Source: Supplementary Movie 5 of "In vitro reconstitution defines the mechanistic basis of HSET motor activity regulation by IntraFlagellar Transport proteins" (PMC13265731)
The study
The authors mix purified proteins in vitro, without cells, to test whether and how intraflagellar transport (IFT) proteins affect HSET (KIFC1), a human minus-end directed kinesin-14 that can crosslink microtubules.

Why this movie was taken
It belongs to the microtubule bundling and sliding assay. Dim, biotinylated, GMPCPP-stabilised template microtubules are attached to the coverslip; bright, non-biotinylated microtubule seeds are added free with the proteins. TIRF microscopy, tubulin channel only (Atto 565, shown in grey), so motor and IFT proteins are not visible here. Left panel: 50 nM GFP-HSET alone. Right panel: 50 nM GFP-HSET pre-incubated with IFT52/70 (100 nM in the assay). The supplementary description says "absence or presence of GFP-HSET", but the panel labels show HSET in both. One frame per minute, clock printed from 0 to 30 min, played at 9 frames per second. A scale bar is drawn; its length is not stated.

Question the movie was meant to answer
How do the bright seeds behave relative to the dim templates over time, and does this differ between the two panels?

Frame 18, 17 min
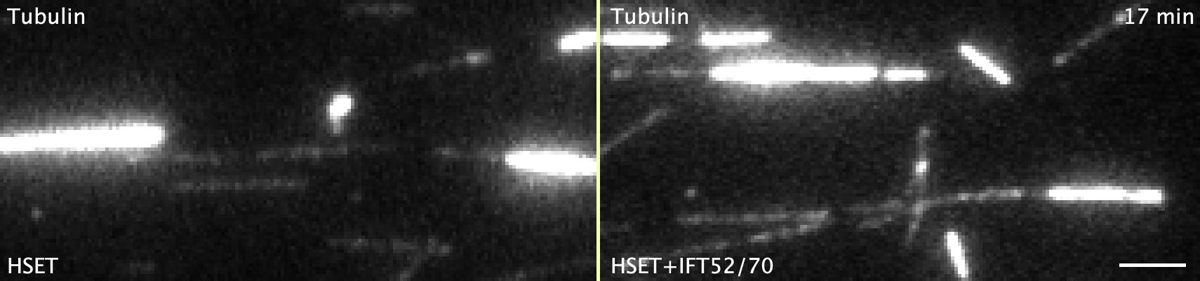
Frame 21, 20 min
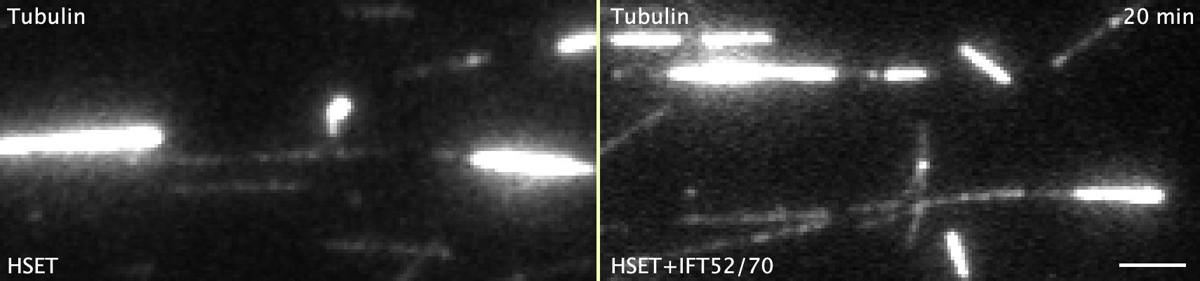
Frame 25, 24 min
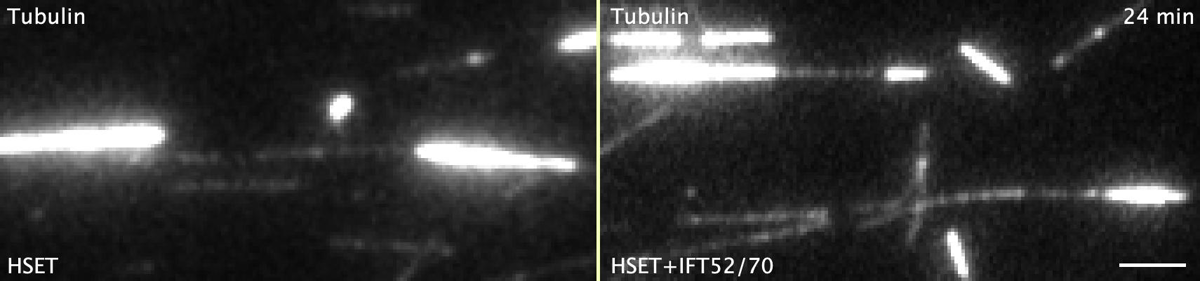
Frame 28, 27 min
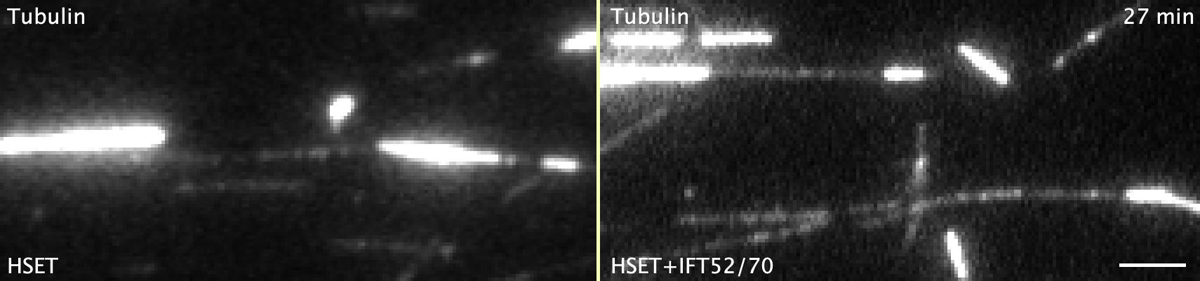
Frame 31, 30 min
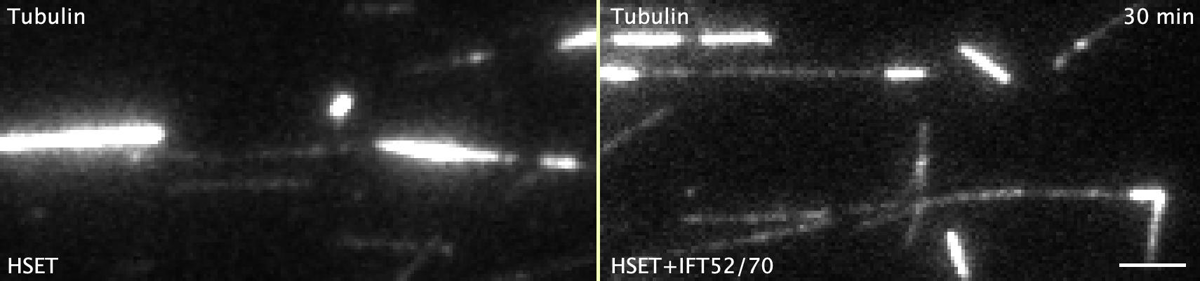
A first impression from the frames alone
The thick rod keeps its speed, and briefly doubles it, while its overlap with the template should be nearly gone. Seen: the template's dim signal appears to end just inside the field edge. The rod's front reaches that point around 23-24 min, yet its rear keeps advancing, with the two largest steps of this run between 26 and 28 min, and the rod stays in line. Inference: if the rod keeps its length and no other template lies outside the field, most of it overhangs by 28 min and only a short stretch overlaps at 30 min. Speed would then not scale with overlap, which argues against fewer motors meaning slower sliding. The HSET-alone rod stops while more than half of it still overlaps. Motors concentrated at the template end, or loss of static crosslinks that act as drag, could explain it.

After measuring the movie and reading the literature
One sliding rod does not slow leaving its track
In 1 of the 2 microtubule rods seen sliding off a track end with HSET and IFT52/70, speed did not fall as contact with the track shrank and roughly doubled for two minutes, but the other rod slowed near its track end and the rod with HSET alone did not slow at the crossing, so no effect of IFT52/70 is shown.

The question is whether a microtubule rod slows as it slides off its template and loses motors. In 1 of the 2 IFT52/70 rods that reach a template end it does not; the other one slows. Whether this is general needs many rods and uncropped, unclipped data, which are not available.

The upper rod is measured well. Movie 4, the GFP-HSET channel of the same field, places the template end just inside the field edge. The rod keeps a length near 7.6 µm until its front crosses that end at about 24 min. Before, its rear moves at 0.64 µm/min on average; after, at 0.83, 0.77, 1.42, 1.60, 0.81 and 0.80. About 1 µm of overlap should remain at 30 min, if the unseen part keeps its length. The burst appears in the GFP edge and in the unsaturated halo, which moves as a rigid profile, while fixed seeds stay put. The rod was already accelerating at full overlap, and that trend alone predicts 0.79-1.00, so only the two burst steps are unusual. Losing overlap did not slow the rod; it was not shown to speed it up.

The lower rod speaks against a general rule. Tracked by halo, it falls from about 10.5 to 4 px per minute, starting as its front passes under an immobile seed at the template end. That seed may be an obstacle, so this is not a clean counter-example, but it is not a repeat.

The reader's contrast with HSET alone fails. That rod runs fastest just past its template end, then stops when its front has bridged a gap to another template. Locking to a template of other polarity would explain the stop, but polarity was not measured.

The paper plots the upper event: Fig. 4a right is evidently this rod, mirrored, with about 1.6 µm of empty field past the end and HSET and IFT52/70 gathered there. It reports no relation of speed to overlap in the passages read. Its HSET-alone kymograph shows a seed halting at the end.

Speed independent of motor number is known for the kinesin-14 Ncd, which is the nearest paper I opened. A 2017 HSET paper on overlap length could not be opened and may already cover or contradict this.

Seen: one rod that does not slow, with a real two-minute burst. Inferred: motor-number-independent sliding. Untested: any role of IFT52/70, the end cluster, a template beyond the crop, and the cause of the burst. Plotting speed against overlap for the paper's 511 tracked seeds would decide it.

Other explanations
1. A second template or other structure outside the crop maintains the drive (20%). For: up to 6.6 µm of overhang and only about 0.7 µm visible. Against: about 1.6 µm beyond the end is empty in Fig. 4a. Not excluded farther out.
2. End-bound HSET-IFT cluster replaces lost motors (15%). For: HSET and IFT52/70 gather at this end. Against: speed returns to 0.8 with the cluster present; the lower rod slows at an end that is also HSET-bright.
3. Ordinary speed drift unrelated to overlap (explains the non-burst rise). For: acceleration already at full overlap predicts it. Likely for that part.
4. Burst from flow or swinging of the overhang (25% of burst). For: the lower overhang swings at 27-28 min. Against: upper rod stays in line.
5. Burst from release of a static crosslink (25% of burst). No direct evidence either way.
6. Missed frames or drift (under 5%). Against: fixed seeds, and the burst is absent in the other mover's halo, though that rod was nearly stopped.
7. Bundle coming apart (5%). Against: halo moves as a rigid profile.
8. IFT52/70-specific (5-10%). Against: HSET-alone rod does not slow at its crossing; lower IFT rod does.

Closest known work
Nearest opened: PMC5992172 (passages): full-length Ncd slides microtubules at a speed independent of microtubule length and thus motor number. Same: speed not set by overlap size. Differs: Drosophila Ncd, population of different lengths. Left as new: one human HSET+IFT52/70 rod followed while its own overlap shrinks, with an unexplained burst.
PMC7244531 (passages): Ncd sliding slows as motor density rises; no correlation with microtubule length. Differs: helical motion is its subject.
PMC6037785 (passages): HSET-tubulin clusters become processive; no overlap-speed relation in passages read.
PMC6200392 (abstract only): PRC1-Kif4A sliding stalls when end-tags collide.
Not opened: Braun 2017 Nat Chem Biol, 'Changes in microtubule overlap length regulate kinesin-14-driven microtubule sliding', seen only in reference lists and not found in searches. I recall HSET slowing in shortening overlaps; an untested lead that would bear directly on novelty.

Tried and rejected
Corrected from my first draft: I had said that both other sliders fail to slow at a template end. The halo track, run since, shows that the lower IFT52/70 rod slows from about 10.5 to 4 px/min.
Drift and frame faults rejected. Edge-threshold artefact rejected: GFP and halo agree on the burst; low GFP thresholds caught the template and were dropped. The rank correlation of -0.82 between speed and overlap is not used as evidence: steps are serial, come from one rod, and overlap is confounded with time.
HSET-alone contrast rejected: that rod crosses the end near x=435, speeds up, and stops only after its front reaches about 20 px onto a second template ending near x=398.
Lower-rod final overlap not measurable: immobile seed masks it, and the halo below it is corrupted by the swinging arm and scale bar after 26 min. Motor density not measurable: clipped display.

